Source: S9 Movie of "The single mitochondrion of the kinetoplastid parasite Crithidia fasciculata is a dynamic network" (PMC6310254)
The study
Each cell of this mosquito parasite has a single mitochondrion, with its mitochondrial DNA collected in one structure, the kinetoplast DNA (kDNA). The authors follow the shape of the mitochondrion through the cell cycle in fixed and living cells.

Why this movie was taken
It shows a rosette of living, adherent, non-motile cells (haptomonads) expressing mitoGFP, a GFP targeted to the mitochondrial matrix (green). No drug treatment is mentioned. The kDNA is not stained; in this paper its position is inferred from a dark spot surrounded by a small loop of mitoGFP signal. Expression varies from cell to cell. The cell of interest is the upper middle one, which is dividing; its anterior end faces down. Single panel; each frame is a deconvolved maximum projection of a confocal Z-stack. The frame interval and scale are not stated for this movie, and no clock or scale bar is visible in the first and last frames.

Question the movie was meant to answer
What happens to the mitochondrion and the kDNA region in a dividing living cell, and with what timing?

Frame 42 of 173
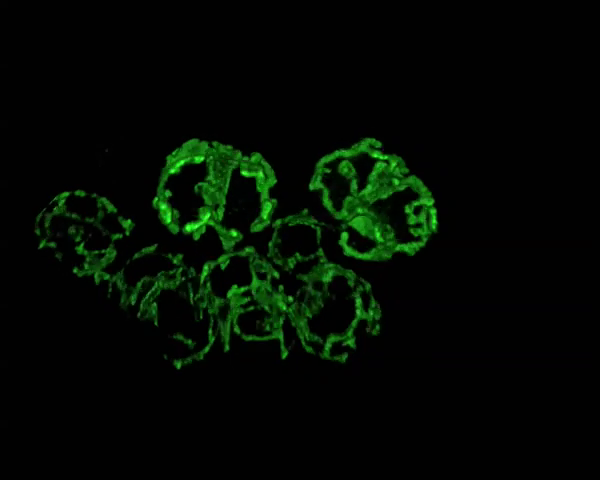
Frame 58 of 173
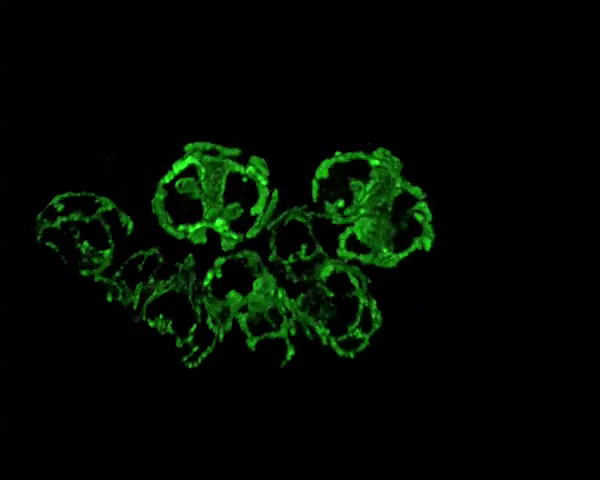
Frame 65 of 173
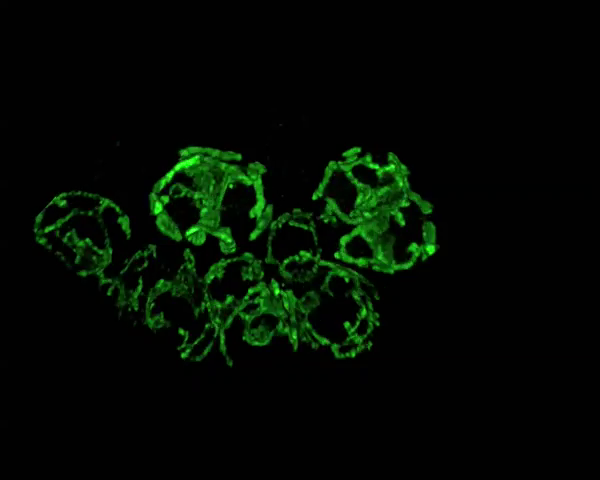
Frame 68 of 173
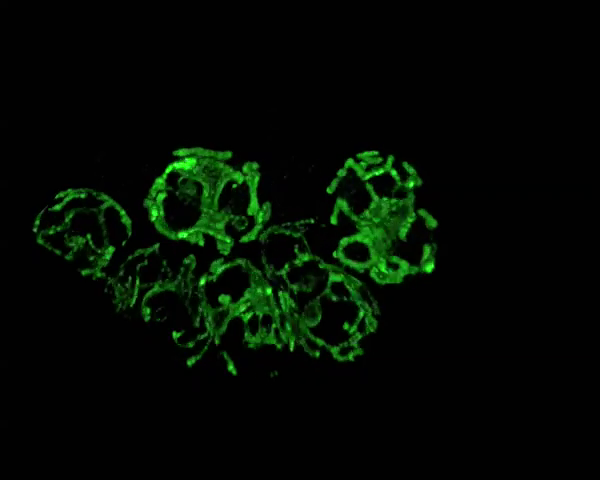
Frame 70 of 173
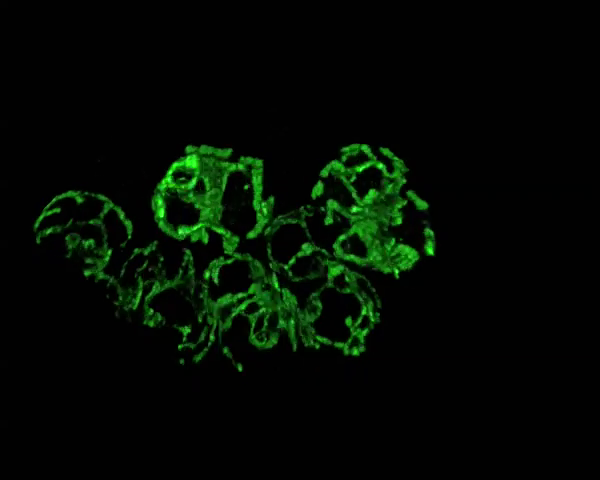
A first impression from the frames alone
One presumed kDNA loop becomes a pair joined by a thin matrix strand that crosses the midline. Frames: up to about 45 a single patch or lobe hangs from the midline strand. Small loops or stubs then stand on both sides, and near frame 59 they look like the two ends of one thin crossbar through the midline. Established: in trypanosomes, sister kDNAs stay linked by a filament late in segregation, and each is tied to a basal body. Inference: the crossing strand could be a matrix sleeve around a late kDNA-kDNA link, or two stalks pulled apart by separating basal bodies. The organelle is still shared, so the genome region would separate long before mitochondrial division.

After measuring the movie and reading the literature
Two stalked loops line up across the midline
In one dividing Crithidia cell, the small mitochondrial loop presumed to hold the mitochondrial DNA gives way to loops on stalks on both sides, which for a few frames line up like a dumbbell; the paper already reports the split and the stalks, and whether the stalks are linked through the middle is untested.

First, what cannot be tested here: there is no DNA label, no basal-body label and no depth information, so neither a kDNA link nor a pulling force can be checked. Continuity of the strand through the midline is also not shown.

Crithidia keeps its mitochondrial DNA in one disk, which in mitoGFP films is inferred from a dark spot ringed by a small loop of matrix. The question was whether, in this dividing cell, one loop becomes two joined by a strand.

The picture is real but brief: 1 cell, with a clear dumbbell in 2 frames (59, 61) and poorer versions at 60, 63 and 69. A line search found signal above background on both flanks at 59, 60, 61 and 63, none at 26-58, and again in 11 frames at 72-97. Both sides are occupied in 0 of 12 frames at 46-57 and 9 of 12 at 58-69, so the pair becomes frequent at 58, later than proposed. Against a clean change from one to two, early frames also score two-sided (17 of 20 at frames 1-20), partly from rim and sheet signal, and a wide patch straddles the midline in some of them. Fixed-line profiles dip along the strand, and at 63 the left strand runs to the side wall while the ring lies above it.

The best reading, near 65%, is two stalks that line up. The source paper describes the haptomonad kDNA loop as sitting on a tubule stalk and being very mobile. A neighbouring cell shows a ring on a stalk without a visible partner, and in S8 stalked rings persist in daughters that look separated. The neighbour may be dividing too and S8 has slices removed, so hidden partners or links remain possible. Left and right loops seem to come and go separately, but only by eye. The recurring crossbar signal speaks somewhat against chance alignment. A sleeve around a kDNA link is not excluded; the known filament was reported only in T. brucei.

S8 repeats the split into two stalked loops but not a crossbar: 1 of 5 and 0 of 5 movies opened. In S8 a gap between daughters follows the split within about 3 minutes, so separation 'long before' mitochondrial division does not hold there.

The paper already reports the event: it cites this movie for kDNA division into two loops, shows S8 in Fig 6C, and suggests a tether. Narrow-necked kDNA pockets are known in T. brucei. What is left as new is only the dumbbell view in one cell. Hence low interest.

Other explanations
1. Matrix sleeve round a late kDNA-kDNA link: about 10%. For: collinear arms soon after the pair appears, recurring crossbar signal; the source paper itself suggests daughter kDNAs may stay tethered. Against: the nabelschnur was reported as 'so far observed exclusively in T. brucei' (2017); stalks are still there in S8 after the daughters look separated; strand and ring part at 63. Untested, not excluded.
2. Ordinary remodelling tubules crossing in projection, not kDNA pockets: about 20%. For: maximum projection, constant remodelling, other rings in the same cell (63, 70, 79). Against: ring-on-stalk shape resembles the loops marked as kDNA in Fig 6C.
3. Processing artefact: about 5%. Against: seen over several frames with changing shapes; no duplicate frames.
The reader's 'two stalks pulled apart by separating basal bodies' shares the two stalks with the best reading; the pulling is untested.

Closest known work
Nearest: PMC6310254 (opened, source): same movie, same split, same stalk, and a tether as speculation. Left as new: only the brief collinear dumbbell view in one cell. 
PMC5397073 (opened passages): T. brucei nabelschnur, a filament joining daughter kDNAs, marked by TbLAP1; similar topology, but other species, fixed cells with DNA label, and stated as seen only in T. brucei. 
PMC5118809 (opened passages): T. brucei 'kDNA pocket' seen as a small loop, with constrictions separating it from the rest of the mitochondrion; a loop on a thin neck without a kDNA link. 
PMC10927142 (opened passages): Leishmania mexicana volume EM; two kinetoplasts precede the cytokinesis furrow; no joining strand in the passages read. 
PMC11520290 (opened passages): attached Crithidia; no relevant mitochondrial imaging in the passages read.

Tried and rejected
Lobe-occupancy windows before frame 26: contaminated by rim and sheets, so not used for the single-to-pair claim. Fixed end-point line profiles: low minima where the hand-set line leaves the arm; only local widths and end positions kept. Best-line hits at 3-25: anterior rim. First crop of the right-hand neighbour missed most of the cell; redone in a check. 'Genome region separates long before mitochondrial division': the midline still looks joined late in this movie (frame 172), but the interval is unknown (12-30 s for the laser scanning confocal in Methods); in S8 two loops appear at about frame 74 and a gap between daughters shows by about 79-81, roughly 3 min at the 30 s per frame I infer from the Fig 6C clock. In the one other cell readable, 'long' does not hold.

